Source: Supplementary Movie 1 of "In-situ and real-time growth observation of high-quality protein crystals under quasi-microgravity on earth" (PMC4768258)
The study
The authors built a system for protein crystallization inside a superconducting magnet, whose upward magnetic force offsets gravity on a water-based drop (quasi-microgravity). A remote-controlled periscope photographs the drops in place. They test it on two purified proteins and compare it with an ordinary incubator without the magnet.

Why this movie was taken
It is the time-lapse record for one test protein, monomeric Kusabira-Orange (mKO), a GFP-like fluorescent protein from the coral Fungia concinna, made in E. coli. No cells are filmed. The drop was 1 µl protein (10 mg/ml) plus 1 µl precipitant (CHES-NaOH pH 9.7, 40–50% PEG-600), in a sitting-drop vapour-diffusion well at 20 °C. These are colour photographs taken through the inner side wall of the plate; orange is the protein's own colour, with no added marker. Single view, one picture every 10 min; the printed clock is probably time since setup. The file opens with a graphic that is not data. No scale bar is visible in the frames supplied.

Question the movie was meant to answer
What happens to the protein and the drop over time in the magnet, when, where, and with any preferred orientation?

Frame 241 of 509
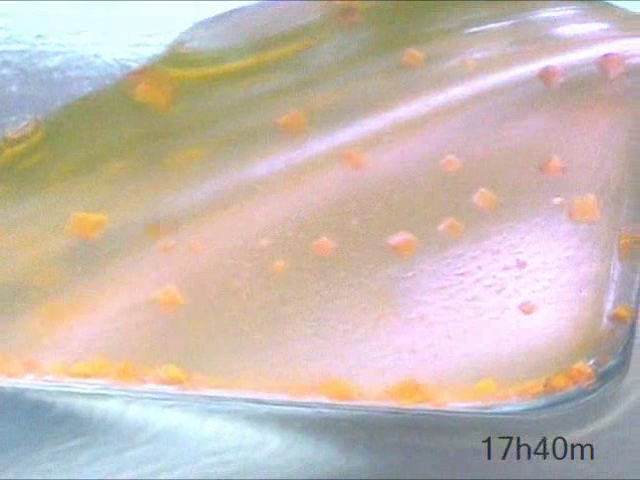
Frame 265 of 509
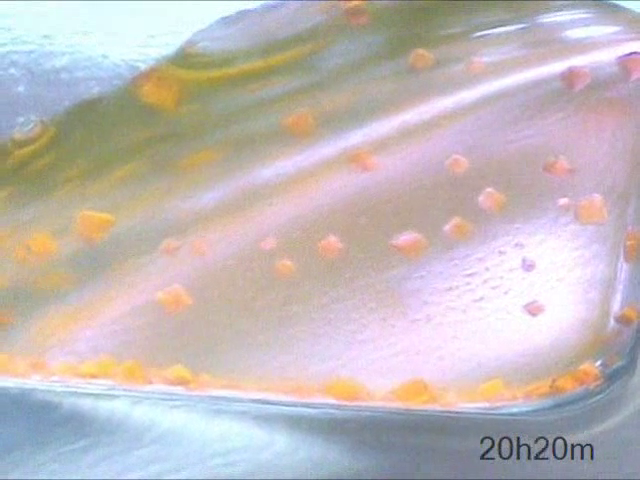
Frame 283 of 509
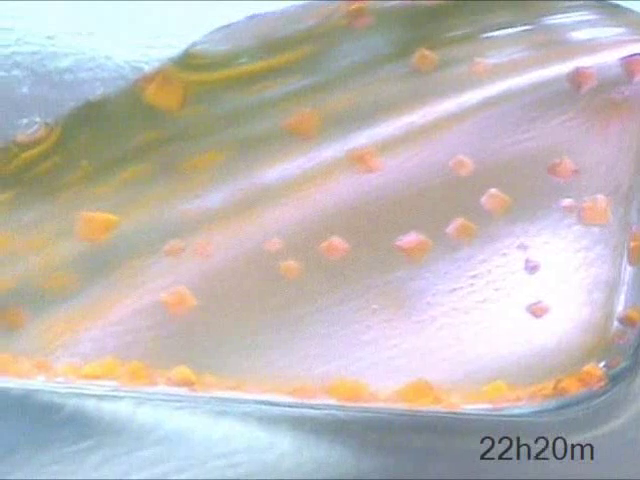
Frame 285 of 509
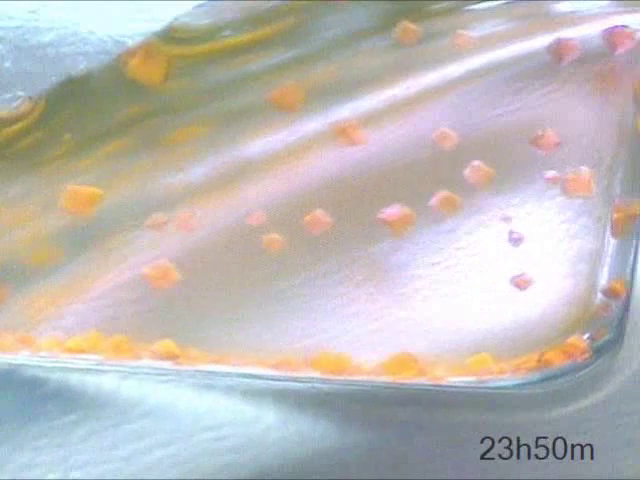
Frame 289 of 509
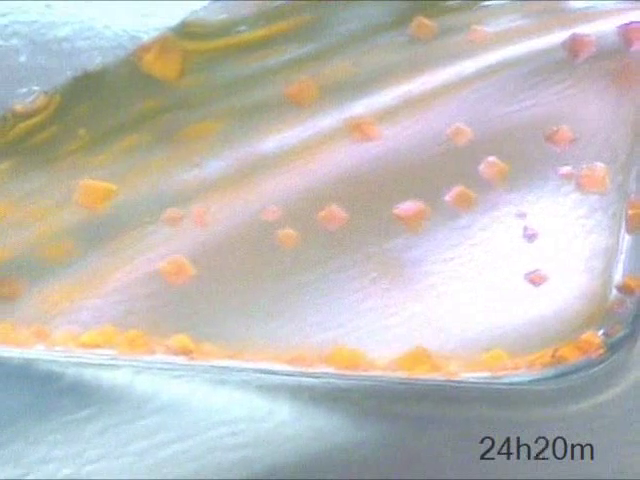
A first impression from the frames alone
Many mid-drop crystals present similar diamond outlines, with the long axis near the floor direction. Frames: many late crystals are diamonds with a corner pointing down. Notes: 12 of 13 elongated outlines lie within about 20° of the floor direction. Established knowledge: ordered protein crystals can align in strong fields through summed magnetic anisotropy. Inference: alignment before attachment would give this pattern, but a sideways optical stretch, or a shared flat face resting on the wall, would too. A few crystals look square or tilted and could be the ones that attached too early to turn.

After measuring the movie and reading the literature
Level diamonds, already reported as magnetic alignment
In one drop, 16 of 18 measured protein crystals look level, as the paper's reported magnetic alignment predicts, but a modest sideways stretch by the optics could produce the same level outlines, so the movie alone does not prove alignment.

The test this claim most needs, a side view of a drop without the magnet, does not exist in the material, and a test I could run weakens the movie as evidence.

The pattern itself is there. In one drop, after removing camera drift, 16 of 18 outlined crystals have their long axis within 20 degrees of horizontal. The count is 14 of 16 or 14 of 18 with other outlines, and 12 of 14 for mid-drop crystals measured from the floor. It is weak at the first frame claimed, 241 (7 of 12), and ranges from 9 of 13 to 12 of 14 in later single frames. Corners do not generally point down: only 2 of 18 outlines show a clear down-tip. Crystals grow without shifting relative to each other by more than 3.8 pixels, and none was seen to turn.

Level outlines need not mean aligned crystals. If the measured shapes are turned at random and then flattened by 21%, the simulated drops look as aligned as the real one (P = 0.61), and 16 of 18 is not unusual (P = 0.14). I do not know whether the curved drop flattens by that much. Corner directions, which flattening should not line up, remain clustered after correction, but marginally (P = 0.023), and some synthetic random sets cluster as strongly.

The case for magnetic orientation therefore rests mainly on the paper. It says the pyramid vertices align with the field and that X-ray images put the crystal c-axis along it. Figure 2a shows these same crystals beside a field arrow. Figure 3a, looking along the field, shows about three large rounded triangular crystals with the magnet and rhombs at mixed angles without it, one drop each; the smaller magnet crystals do not look triangular. Figures 4 and 5 give only diffraction quality. The other movie, of a different protein, shows mostly upright needles with some lying down. A later paper describes similar orientation in thaumatin at 6 T.

I put magnetic orientation at about 70%, optics as the main cause of the level outlines at about 20%. The two can act together. That crystals aligned before sticking, and that off-axis ones stuck too early, is untested: the two clear exceptions are a small crystal and one touching a neighbour.

The finding is already in the source paper. What remains is a count in one drop and a caution that side-view outlines alone cannot show alignment.

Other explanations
(1) Sideways optical stretch as the main cause of the level outlines, 0.2. For: fully reproduces the long-axis result; removing a 1.21 factor drops R from 0.78 to 0.13, though that factor was chosen from the data; random squares squashed 1.21 give R near 1. Against: corner directions (P = 0.023; Rayleigh p 0.006-0.03 across factors 1.0-1.3). That test is weak: synthetic random elongated diamonds reached 0.47 with and 0.69 without the squash in 20 trials, at or above the observed 0.44, and outlines are only about 10-35 px wide. Equal figure and movie aspect excludes a scaling step between them only. (2) Shared flat face on the wall, 0.07. For: crystals keep fixed relative positions. Against: contact fixes the face normal but not turning about it (inference). Not tested directly. (3) Settling in residual gravity, 0.03: effective gravity is -0.11 to 0.15 G, and measured crystals sit at many heights.

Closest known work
Nearest: PMC4768258 (source, opened): the same crystals and the same claim, with X-ray support; what is left is only an angular count and its optical caveat. PMC11825019 (passages opened): thaumatin bipyramids oriented by a horizontal field at 6 T, oriented from the beginning; different protein and geometry, and orientation could not be seen from its vertical-bore side view. PMC9568516 (passages opened): levitated lysozyme; the passage returned concerns force fields, not crystal alignment. PMC11120673 (abstract only): paramagnetic salts.

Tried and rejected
Long-axis alignment as proof of magnetic torque: rejected, because the optical null reproduces it. Corner-down preference: not found. Turning over time: none seen in the well-resolved crystals, inconclusive in rounder ones. Global threshold merged crystals with reflections; a check gave no output and was rerun as checks. Unregistered averaging blurred the crystals through drift. Movie S2 line detection: the first pass was contaminated by a plate seam; after masking, vertical-bin length rose from 22-24 px (frames 250-330) to 344-471 px (420-548), but frame 100, before needles, still gave 124 px, and horizontal bins dominated throughout from drop and floor edges, so it is supporting only. Not possible here: calibration grid, no-magnet side view, in-place indexing.

